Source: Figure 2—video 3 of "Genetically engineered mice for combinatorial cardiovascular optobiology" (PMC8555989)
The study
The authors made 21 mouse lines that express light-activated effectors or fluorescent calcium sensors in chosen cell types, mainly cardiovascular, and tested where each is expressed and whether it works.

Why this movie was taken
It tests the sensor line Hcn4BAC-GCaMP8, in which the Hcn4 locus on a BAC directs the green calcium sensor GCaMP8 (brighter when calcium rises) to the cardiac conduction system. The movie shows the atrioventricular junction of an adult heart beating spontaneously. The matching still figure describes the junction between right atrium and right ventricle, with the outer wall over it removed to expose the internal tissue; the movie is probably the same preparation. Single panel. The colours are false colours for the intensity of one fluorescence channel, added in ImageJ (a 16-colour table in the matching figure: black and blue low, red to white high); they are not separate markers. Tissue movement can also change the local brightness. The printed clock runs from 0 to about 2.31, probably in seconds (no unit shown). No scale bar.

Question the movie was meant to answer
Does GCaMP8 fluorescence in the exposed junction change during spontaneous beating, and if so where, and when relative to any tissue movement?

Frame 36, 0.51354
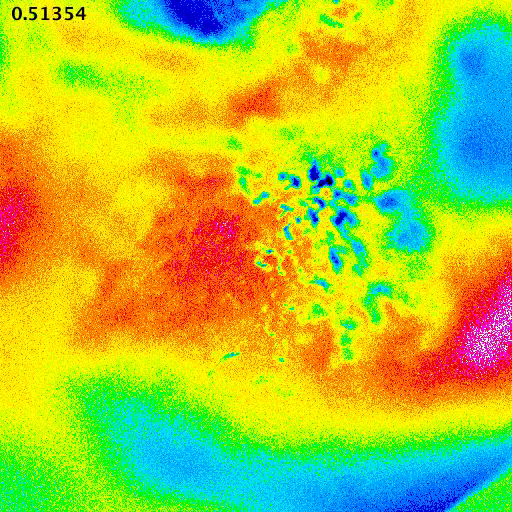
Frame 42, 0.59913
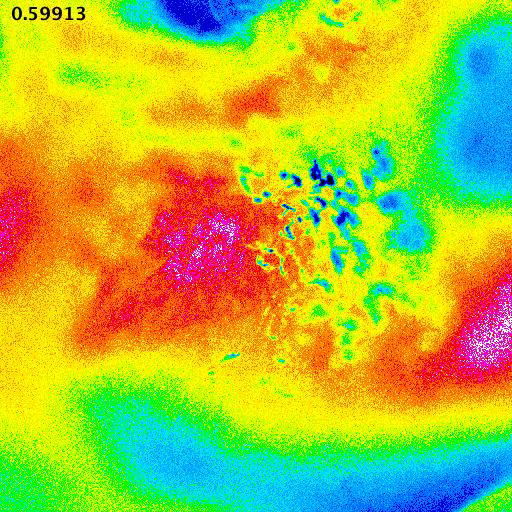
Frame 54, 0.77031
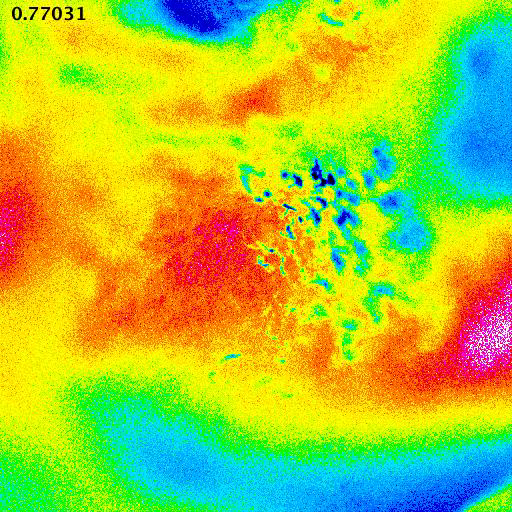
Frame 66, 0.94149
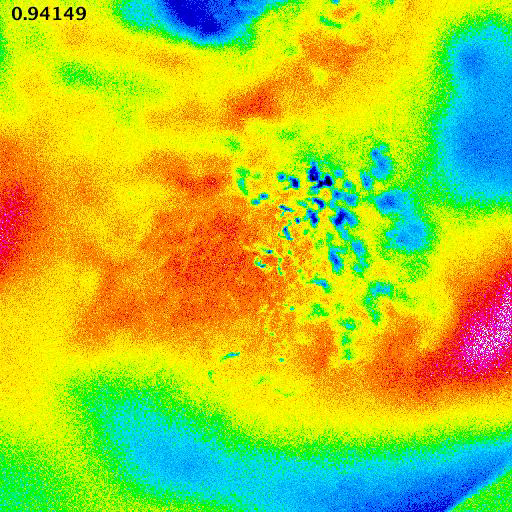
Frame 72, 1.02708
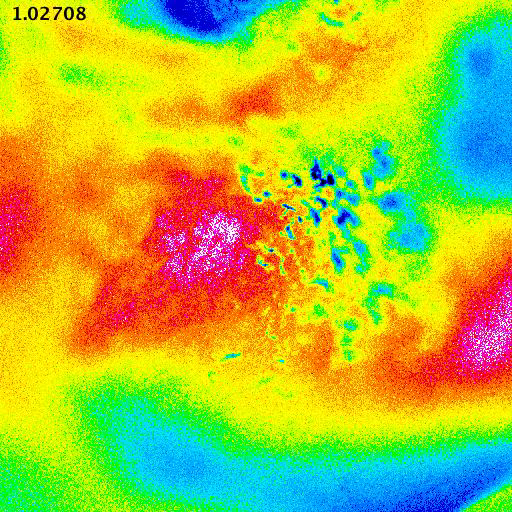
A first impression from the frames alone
The junction activates in a repeatable order: upper margin first, landmark side of the focus last. Seen: at 0.514, 0.941, 1.369 and 1.797 the upper-margin patch brightens while the landmark side of the focus is dim or still fading. One sample later that side becomes the brightest tissue. At 2.225 to 2.311 the patch levels off while the landmark side still climbs. Expression density can scale a signal but cannot make one region rise as another falls, so calcium timing differs between regions. Known: AV nodal myocytes conduct slowly because coupling is sparse and their upstroke depends on calcium current. Inference: the lag could be impulse delay into nodal tissue, seen directly with a genetically targeted sensor. Slower calcium release in cells excited at the same time would look similar, and tilt could add to the faintest early gains.

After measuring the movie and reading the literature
Calcium sweeps across the exposed heart junction
In all six beats recorded from one adult mouse heart, calcium in the exposed junction between the right chambers rose first at the upper edge and some tens of milliseconds later on the right side of the brightest spot; whether this is slow electrical conduction was not tested.

The mechanism proposed, impulse delay into nodal tissue, cannot be tested here: there is no voltage, ECG, motion block, pacing, histology, scale bar or second heart. What can be tested is regional timing.

The movie holds 28 real images, 85.6 ms apart, covering six beats of one heart. With the false colours turned back into intensity, the junction does not brighten all at once. At the first onset sample the top edge had completed more of its rise than the landmark side of the focus in 6 of 6 beats; so had the upper-left horn, the reader's patch and the far side of the focus. The landmark side is therefore last, repeatably. It was still dimming at three of the four times the reader named and had begun to rise at the fourth. The reader's middle step fails: the patch led the far side of the focus in only 3 of 6 beats, and the lower-left in 2 of 6. The true leader is the top edge above the patch.

Movement does not explain the main order. Tissue shifts by about 2 px and converges by up to 1.9% on onset samples, and motion does correlate with edge gain (r=0.74). But intensity gradients are shallow, convergence adds at most 2.9 grey, and correcting for it keeps the order in 5 of 5 beats tested. It does remove the patch's marginal gain at 0.514. Simultaneous onset with slower rises fits worse than delayed onset in every version, though a sigmoid rise narrows the gap; simulations showed the comparison can separate the two (6 of 6 and 0 of 6). Two blended layers firing in turn remain possible.

The delay, 28-73 ms depending on assumptions, is compatible with slow AV nodal conduction, which is textbook and has been mapped by voltage in rabbit. What is new is only its appearance as a calcium order with an HCN4-targeted sensor in one mouse junction.

Two points count against a simple nodal-entry story. Calcium runs from the ventricular-labelled towards the atrial-labelled side, and a twitch begins with or slightly before the first calcium rise in the field. The paper says the signal precedes ventricular contraction; that holds here only if the twitch is atrial, which was not identified. A retrograde or escape rhythm, known from rat AV rings, is not excluded.

The source figures for this experiment show three stills and no regional order. Decisive test: voltage, calcium and ECG together at 500 frames per second or more under blebbistatin, pacing atrium and ventricle in turn, in several hearts.

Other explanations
1. Motion, tilt or compression. For: shifts coincide with onset samples, r=0.74 with edge gain; explains the marginal patch gain at 0.514. Against: gradients too shallow, convergence at most 2.9 grey against edge steps of 7-28, order kept after correction in 5 of 5 beats. About 5% as main cause.
2. Same excitation, slower calcium release or sensor kinetics on the landmark side. For: no voltage; 85 ms sampling; a sigmoid rise narrows the gap. Against: rise-only models lose in all versions, and focus-right still falls when the edge has made over half its rise in 2 of 6 beats (0.941, 1.369). A delayed release is not excluded. About 20%.
3. Two tissue layers or cell types, each firing nearly at once and blended by scattered light. For: wide-field image; a discrete atrium-node step is known in rabbit. Test: a two-layer mix fitted worse (BIC 610 v 418) but its beat amplitudes were held nearly fixed, so the test is unfair and not decisive. About 30%, overlapping with the main reading.
4. Retrograde, escape or AV-ring rhythm. For: RV-to-RA direction, slow rate, opened wall. Against: no ECG or atrial/ventricular marker; a twitch precedes or accompanies onset. Direction alone cannot settle it. About 20%, a variant of the main reading.
5. Camera readout or aliasing. Andor iXon camera exposes rows together (general knowledge); fast rise and slow fall argue against time reversal. Under 3%.

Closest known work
NEAREST: PMC10154624 (opened), voltage mapping of perfused rabbit AV node under blebbistatin. Same: ordered, delayed activation, with an atrium-node step delay and slow nodal spread of 0.07-0.1 m/s. Differs: rabbit, voltage, 1000 frames/s, anatomically located node. LEFT AS NEW: only that a regional calcium order is visible with an HCN4-targeted sensor in one adult mouse junction.
PMC4001877 (opened): mouse AV node conduction intervals by microelectrodes with a Cx40-eGFP guide; no calcium, no map.
PMC3572393 (opened): review of slow nodal conduction, sparse connexins and nodal extensions.
PMC6692414 (opened): rat AV-ring ectopic pacemakers with retrograde spread; relevant to direction only.
PMC8555989 (opened): source; spread reported only in the E13.5 heart.
PMC6698704 (abstract only): voltage-calcium mapping of mouse sinoatrial tissue.
Ten searches found no calcium activation map of adult mouse AV junction with a genetic sensor; papers outside the open collection were not reachable.

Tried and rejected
Linear fit to the Fourier lag map was spoiled by phase wrap (R2 0.21), so no speed is taken from it. Landmark-side box dropped as primary evidence for motion sensitivity. No velocity: no scale bar. The E13.5 lag map was dropped because the period estimate picked half the beat. The left-ventricle lag range (3.4% of a beat) is a check on another line and tissue, not a true negative control. The two-layer fit was inconclusive. My first draft called the reader's whole order confirmed; the per-beat counts narrowed it.

